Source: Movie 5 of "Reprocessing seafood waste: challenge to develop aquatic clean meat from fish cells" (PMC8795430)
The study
The authors grew a cell line, called deSc, from fin tissue of the thread-sail filefish Stephanolepis cirrhifer. They change the culture medium, serum or flask coating, without genetic manipulation, and film how the cells respond, with food production in mind.

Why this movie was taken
It belongs to a series testing different sera. Cells were seeded in L-15 medium with 10% fetal bovine serum in a collagen I-coated flask; 24 h later they were washed and given L-15 with 10% heat-inactivated salmon serum (SeaGrow). Normal deSc cells are fibroblast-like, about 20-50 µm in size. Culture is at 25 °C without CO2. This is a single greyscale transmitted-light view with no stain or fluorescent marker. The methods give one picture every 60 s; many frames in the file are repeats. No clock or scale bar is visible in the first and last frames, and the delay between serum change and first frame is not stated.

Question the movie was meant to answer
Does changing to salmon serum alter the shape, size or internal appearance of the cells, and if so, when and in how many of them?

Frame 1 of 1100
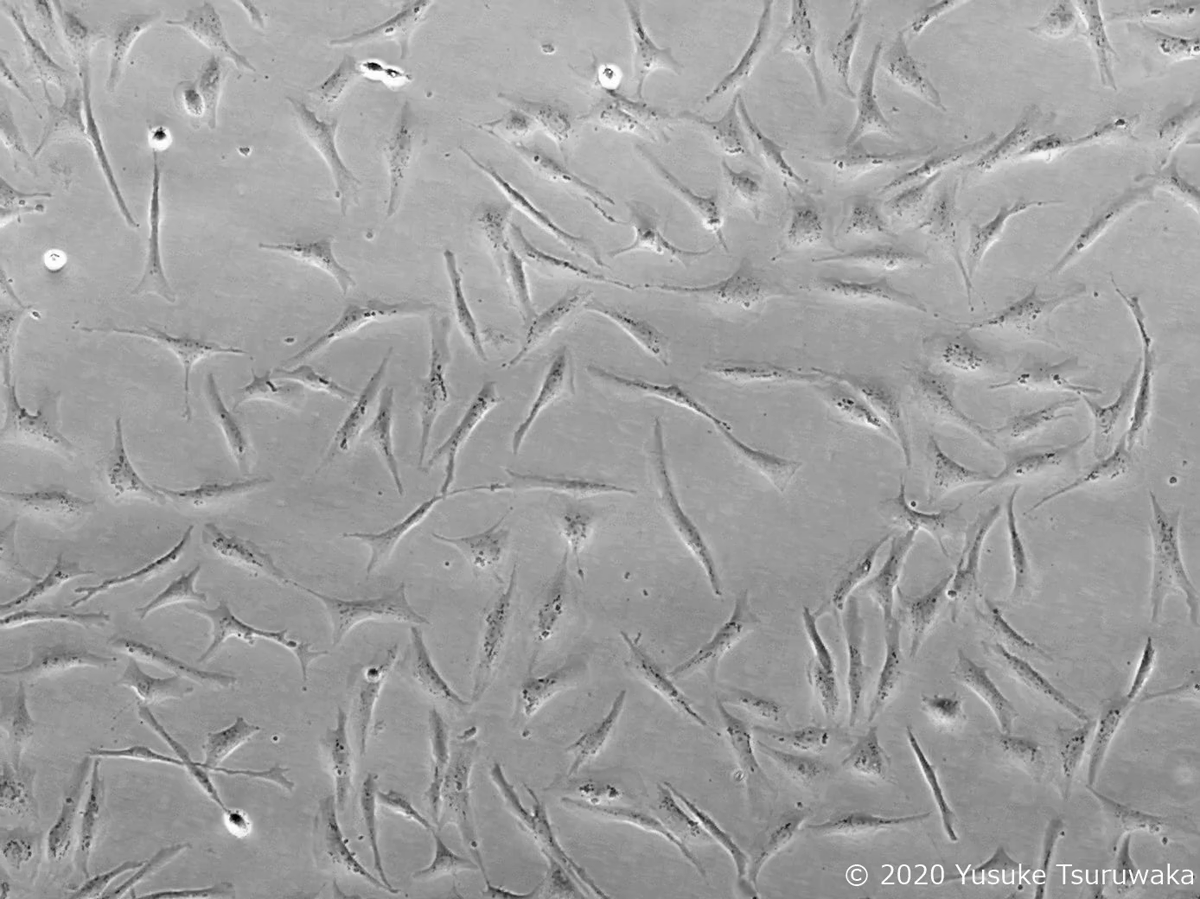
These are deSc cells, fibroblast-like cells derived from filefish fin, growing as a sparse single layer on collagen I. Such cells normally grip collagen through integrins, and their actin and microtubules hold them in a polarised shape as they crawl. Serum supplies growth factors, bioactive lipids, lipoproteins and attachment proteins that tune spreading, contractility, division and fat storage. Replacing bovine with salmon serum changes that whole mixture at once, so the experiment asks whether the cells keep this form or change shape, size or contents. Heat inactivation should limit complement attack, but not other serum effects.

At this point the population still looks fibroblastic and well attached. Most of the hundred or more cells are spindles or have three or more tapering processes, and they are separated by bare substrate, with some lying side by side in small local groups. Many already carry small dark granules around the nucleus, probably lysosomes, endosomes or lipid droplets, which unstained optics cannot tell apart. Any later build-up must be judged against this start. A handful of rounded, bright cells have little spread contact with the substrate; they could be dividing, dying or poorly attached. Because the delay after the serum change is unknown, this is an early reference, not a strictly unexposed baseline.

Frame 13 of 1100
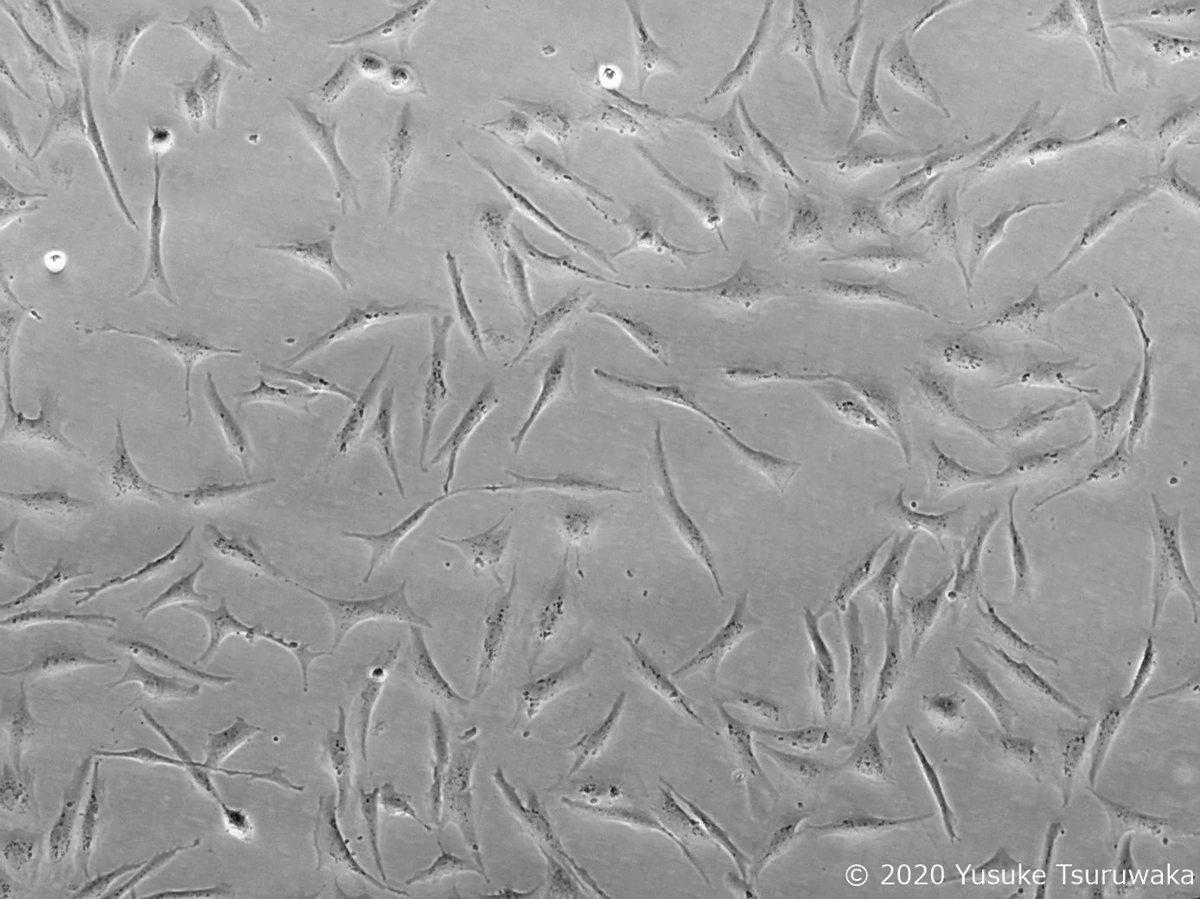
Most deSc cells keep their fibroblast form over this short interval (roughly 6 to 12 minutes if pictures are 60 s apart), so their adhesions and cytoskeleton are holding. Granule content has not clearly changed either, and there is no population-wide response to salmon serum yet.

The clearest change is in a tightly paired set of rounded cells near the upper edge, which lose their bright halos and broaden into two low, separate bodies. They are probably daughters finishing division: mitotic cells dismantle much of their adhesion and stiffen their cortex, then relax it and rebuild integrin contacts to flatten. Rounding was not filmed, so this remains an inference, but it favours division for this pair among the rounded cells noted earlier. A rounded cell beside a spindle nearby also flattens. Two isolated round cells stay compact and bright, so they may be loose or dying.

One long spindle near the centre draws in its upper end slightly and narrows at the other, consistent with ordinary retraction during crawling.

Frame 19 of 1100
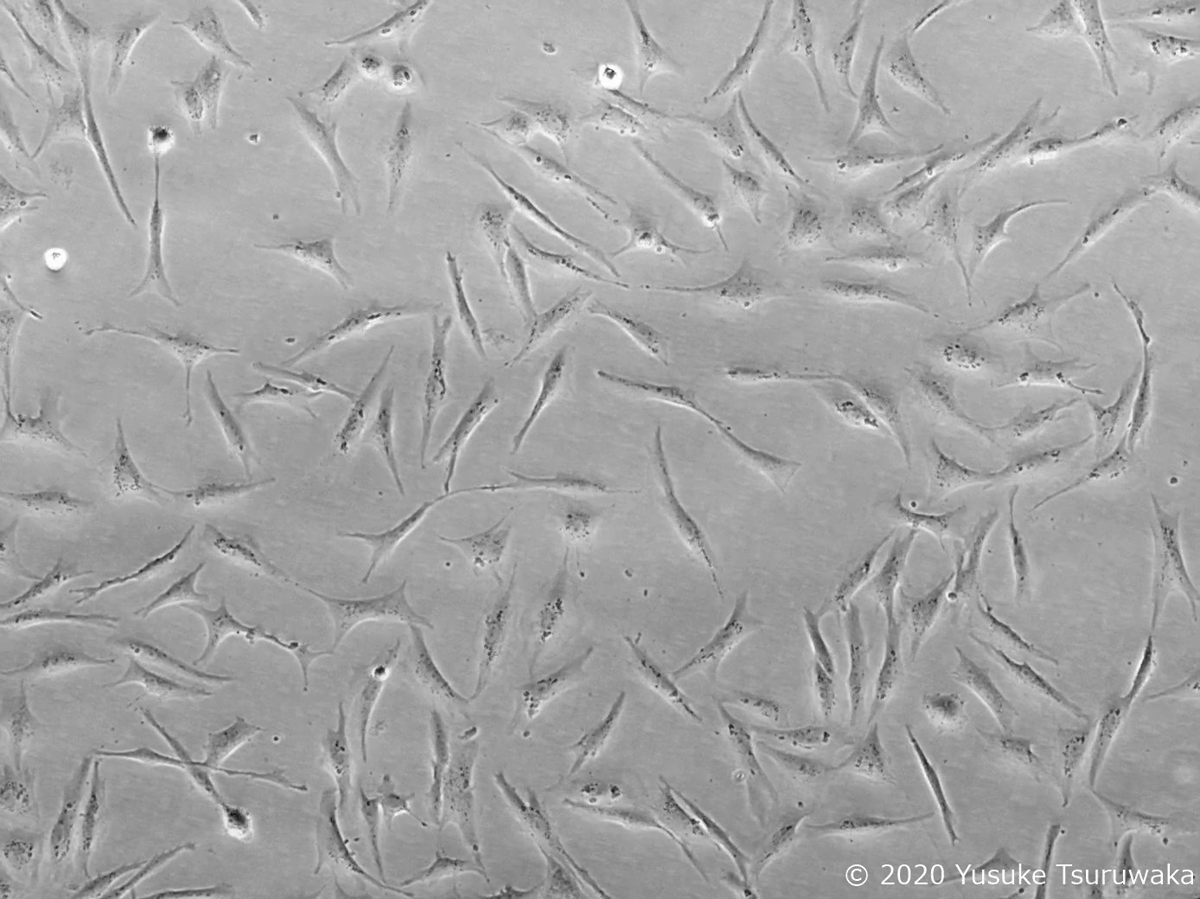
The deSc population keeps its adherent, fibroblast-like form, with no shared shift in shape, size or granule content. Some three to six minutes, taking 60 s per picture, is probably too short for much change in gene expression or lipid storage, so this stability says little yet about longer exposure to salmon serum.

The probable daughter pair near the upper edge continues to settle. Both bodies lose more of their remaining bright rim and their dark contents become easier to see, as expected if each cell is becoming thinner while its cortex relaxes and adhesions re-form. This continued spreading fits late division better than death, though cytokinesis itself was not seen.

The long central spindle draws its upper end in slightly further, in the same direction as before, and its lower end narrows to a thread without shortening. Both fit slow withdrawal, probably through actomyosin pulling as adhesions release. The two isolated round cells remain compact and bright, with no sign of spreading.

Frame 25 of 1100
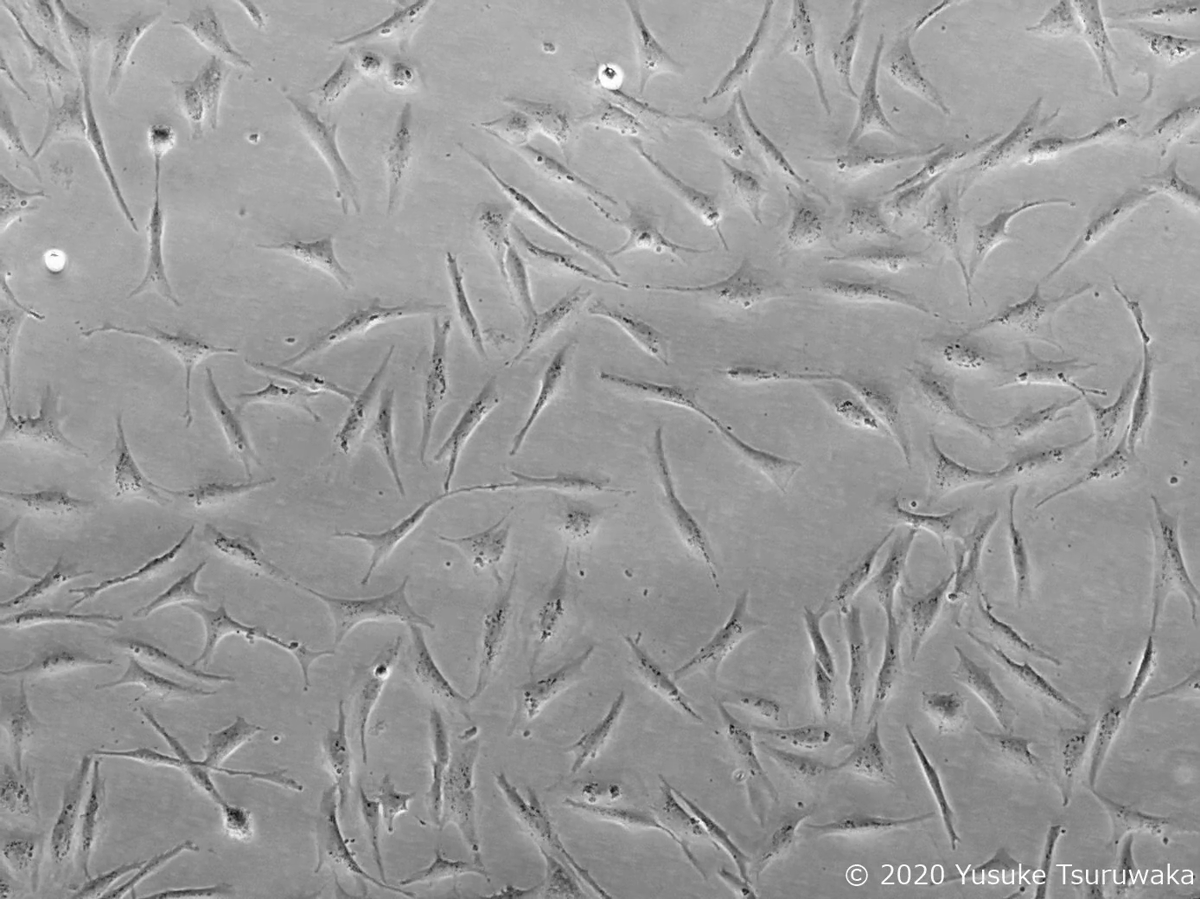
The deSc cells are making small individual shape adjustments, with no shared response to salmon serum in shape, size or granule content over roughly three to six minutes at 60 s per picture.

The long central spindle shortens again, and its lower end is now a beaded thread, so this is a sustained retraction, consistent with actomyosin contraction and adhesion release. One spindle in a small cluster left of centre instead pushes its free tip slightly outward, probably through actin assembly. Such opposite behaviours fit ordinary, uncoordinated crawling better than a general contraction caused by the serum.

The probable daughter pair dims further at its rims, and the compact granular cell at lower right becomes more angular, as if gaining new adhesions. The rounded body at the end of a slender process in the upper left also loses some halo, suggesting slight flattening, though whether it is a separate cell is unclear. The two isolated bright cells still do not spread.

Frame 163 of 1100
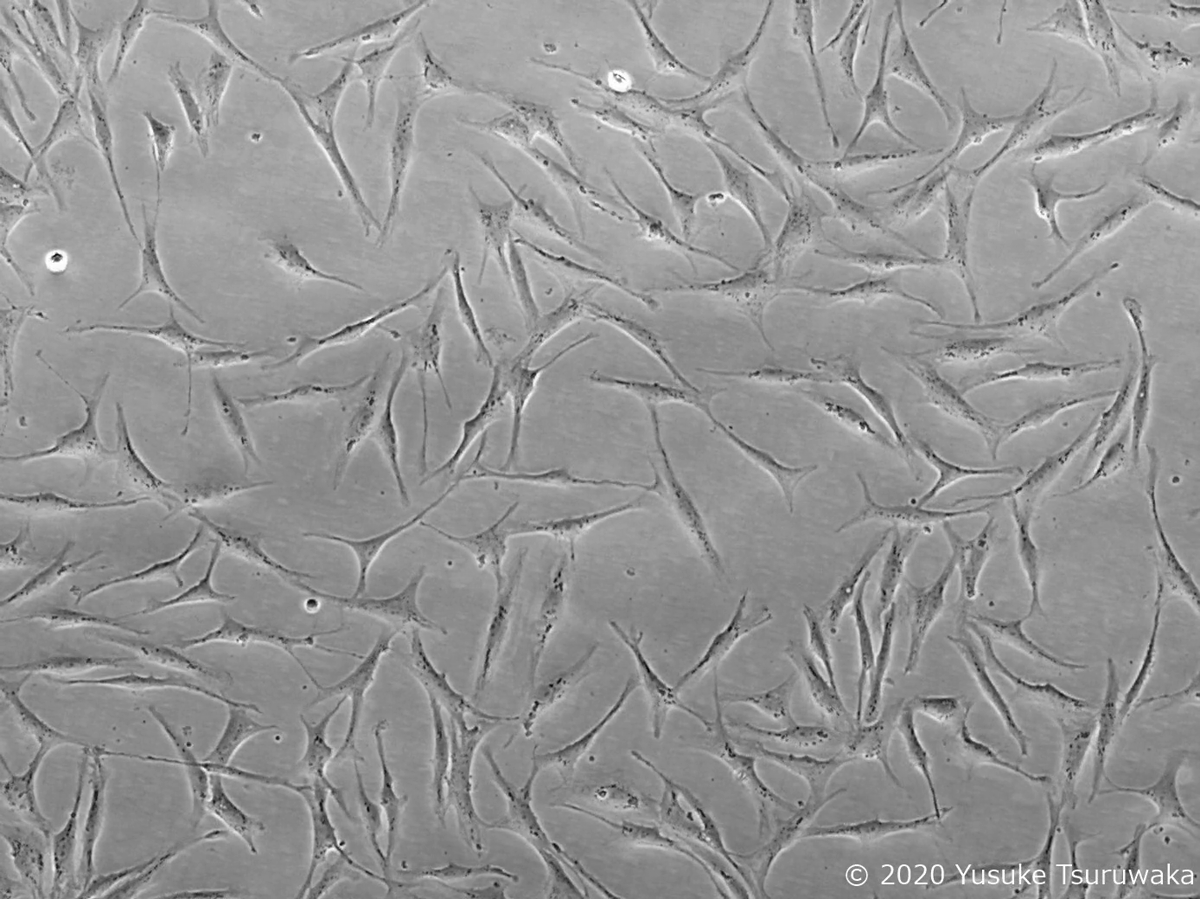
Over this longer interval, some 70 to 140 minutes at 60 s per picture, the deSc cells remodel substantially but stay fibroblastic. Many become slimmer and longer, with concave edges between anchored tips, most clearly in the clusters toward the right side. Actomyosin tension probably draws in broad margins while actin assembly extends the ends. Sharper cell edges fit this, although a focus shift could add to them. Whether salmon serum drives the narrowing or the cells are simply continuing to spread after handling cannot be told without a control.

Several rounded cells re-attach. The upper pair is replaced by spread, tapering cells, the round body on the slender process flattens into a small angular cell, and a rounded cell at lower left elongates. The two isolated bright cells still fail to spread.

The long central spindle pushes back out at the upper end it had been drawing in and replaces the beaded thread at the other with a broad tip, so its retraction was reversible. One curved cell at upper right instead contracts into a compact, bright-edged body. Granules show no general build-up, so fat accumulation is not evident yet.

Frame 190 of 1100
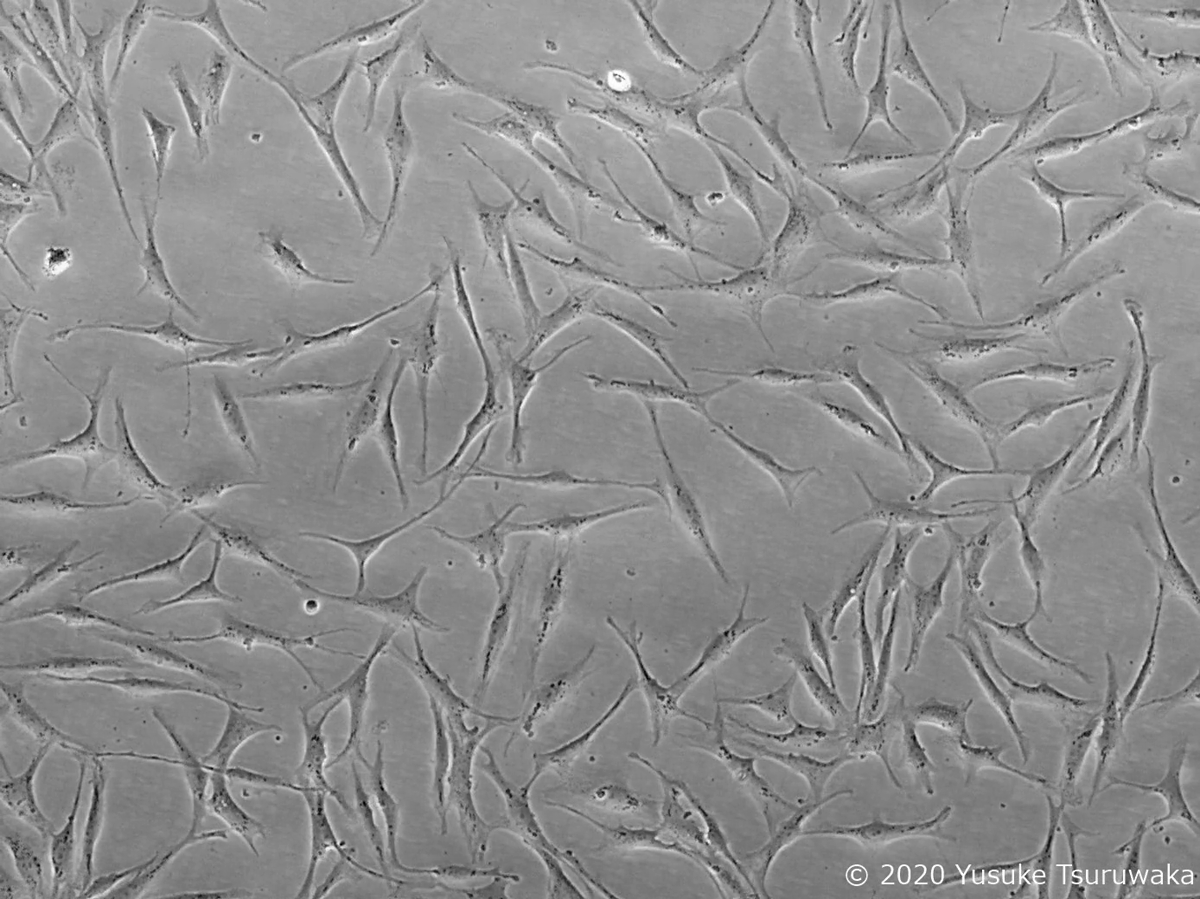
The deSc cells are mainly crawling and rearranging contacts over roughly 15 to 25 minutes at 60 s per picture, with no further population-wide narrowing. This weakens the idea of a steadily progressing contraction caused by salmon serum, though the interval is short.

Left of centre, a slender spindle extends down to meet its neighbour nearly end to end, as that neighbour separates from the branched cell beside it. The long central spindle now pushes its lower tip out slightly, while a spindle at lower right withdraws its long tail and shortens. Local actin assembly and rear-adhesion release probably produce these opposite moves. The compact curved cell at upper right lengthens its arms again, so its contraction looks reversible rather than the start of rounding.

The isolated round cell near the left edge turns ragged and lumpy without spreading, possibly blebbing as it dies, although early attachment is not excluded. Granules do not visibly accumulate across the population.

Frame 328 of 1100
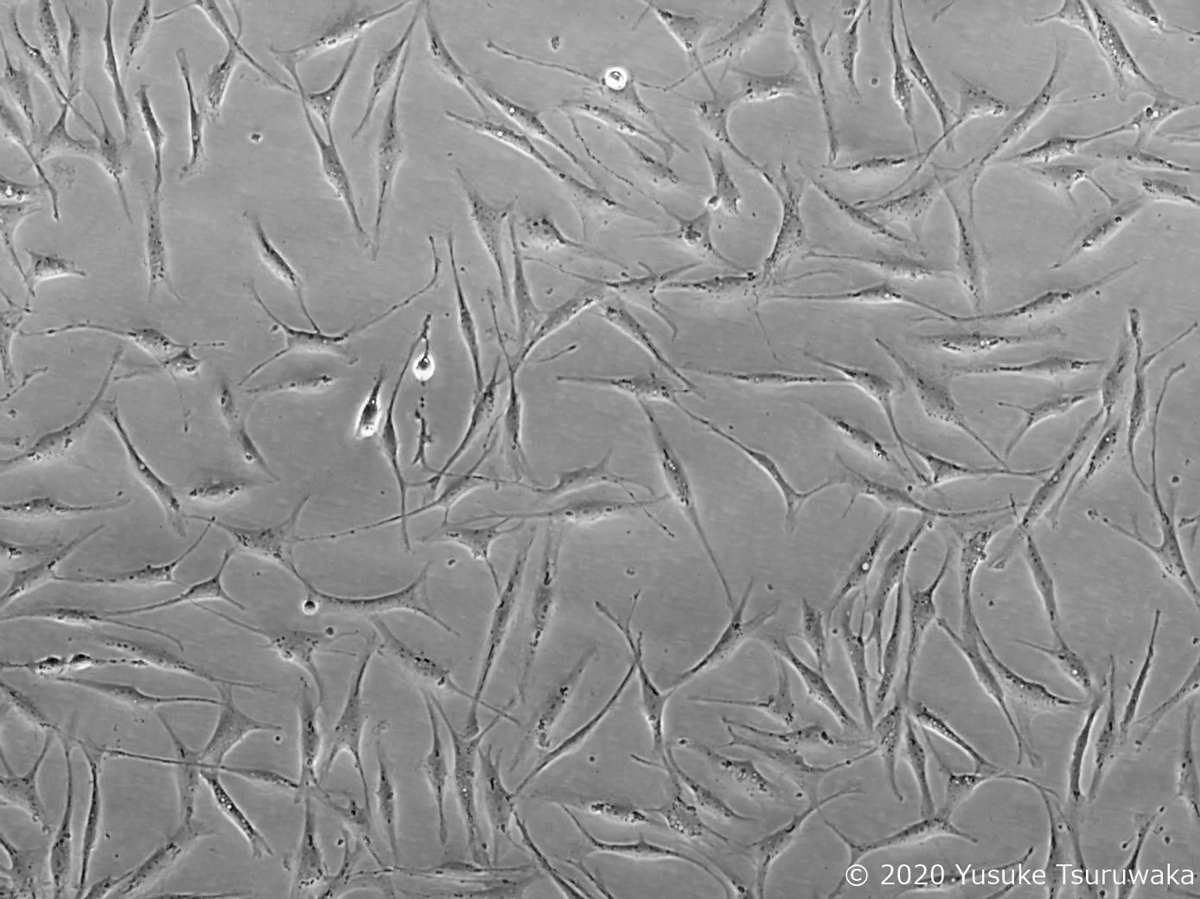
The deSc cells are dividing while the rest of the layer keeps crawling, so salmon serum has not blocked mitosis in these cells. Left of centre, a spindle rounds into a bright body, then becomes two small bodies in line, which flatten and draw apart as probable daughters. Contraction to two bodies takes about 20 frames, or some 10 to 20 minutes at 60 s per picture.

Two neighbouring spindles now contract into bright bodies. One leaves a beaded strand where its long process lay, probably retraction fibres still gripping collagen. Mitotic entry is likely, but stress or detachment could look the same. Among the lower-left spindles, a long cell contracts between its stretched processes and has just become two bright bodies in line, a second division.

The ragged cell near the left edge has spread into a small angular cell, so my suggestion that it was dying now looks wrong. The isolated bright cell at the top stays round.

Most cells remain slender and fibroblastic. Small, round, bright vesicles now appear beside the nucleus in a minority of cells, a first hint of changed contents; lipid droplets or vacuoles could look like this.

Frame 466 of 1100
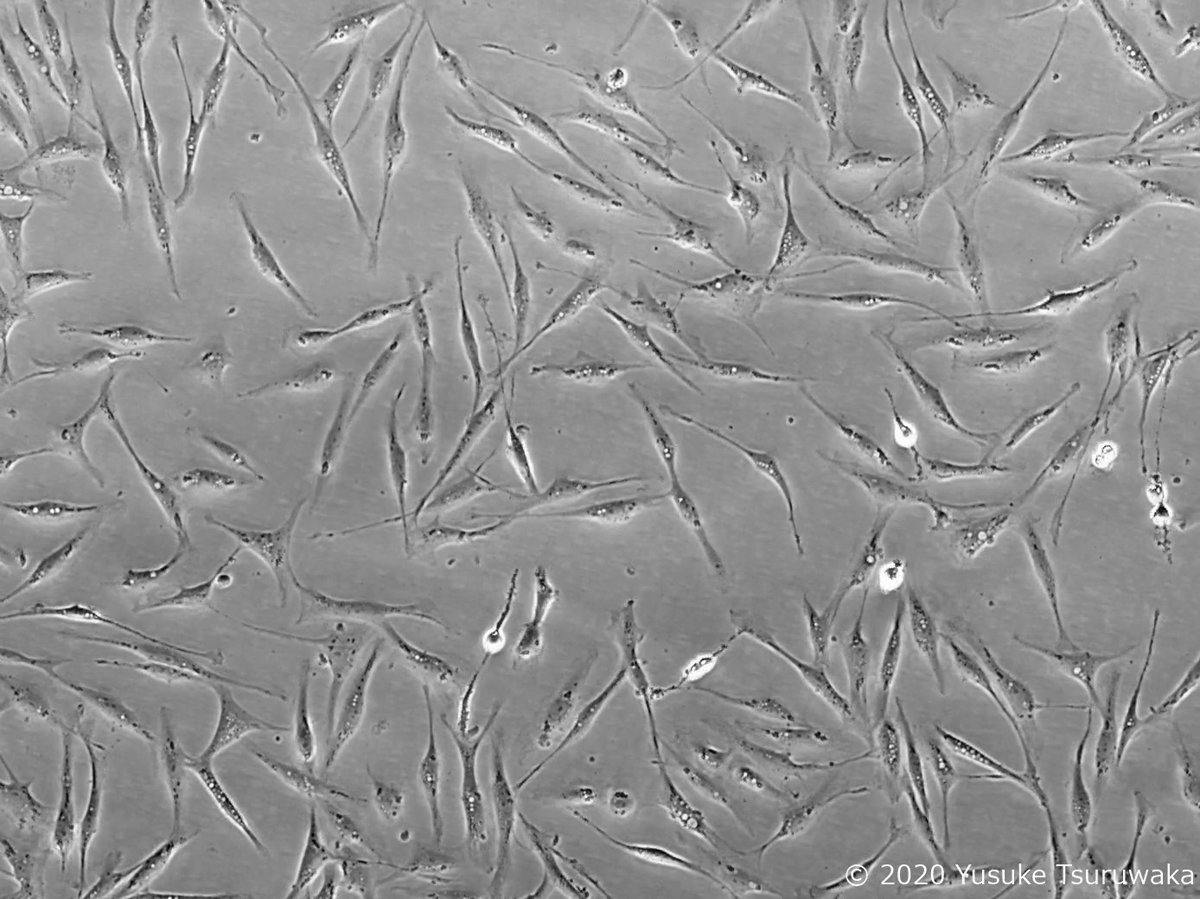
The deSc cells are dividing more often, so mitosis under salmon serum is no longer a rare event in this field. The long central spindle gives the clearest sequence: it rounds up while thin processes stay attached at both ends, then becomes two bodies in line that lengthen into end-to-end spindles. The retained processes probably guide the daughters as they respread along the mother's axis. A cell near the bottom also rounds and splits, but its daughters remain small and round, so recovery speed varies. Each of the two contracted spindles noted earlier splits into two bodies that flatten, which establishes mitosis rather than detachment.

About six further cells are now rounded or paired, mostly in the right half and lower centre. Some are probably in mitosis, though death is not excluded for each. Growth factors in the new serum could have brought cells into division together, but without a control this is a guess. The isolated bright cell at the top shrinks around dense, lumpy contents beside a neighbour, so it is probably dead.

Bright, round vesicles near many nuclei become about four times denser in the cell layer, too large a rise for focus alone. They could be early lipid droplets or vacuoles. Non-dividing cells remain fibroblastic.

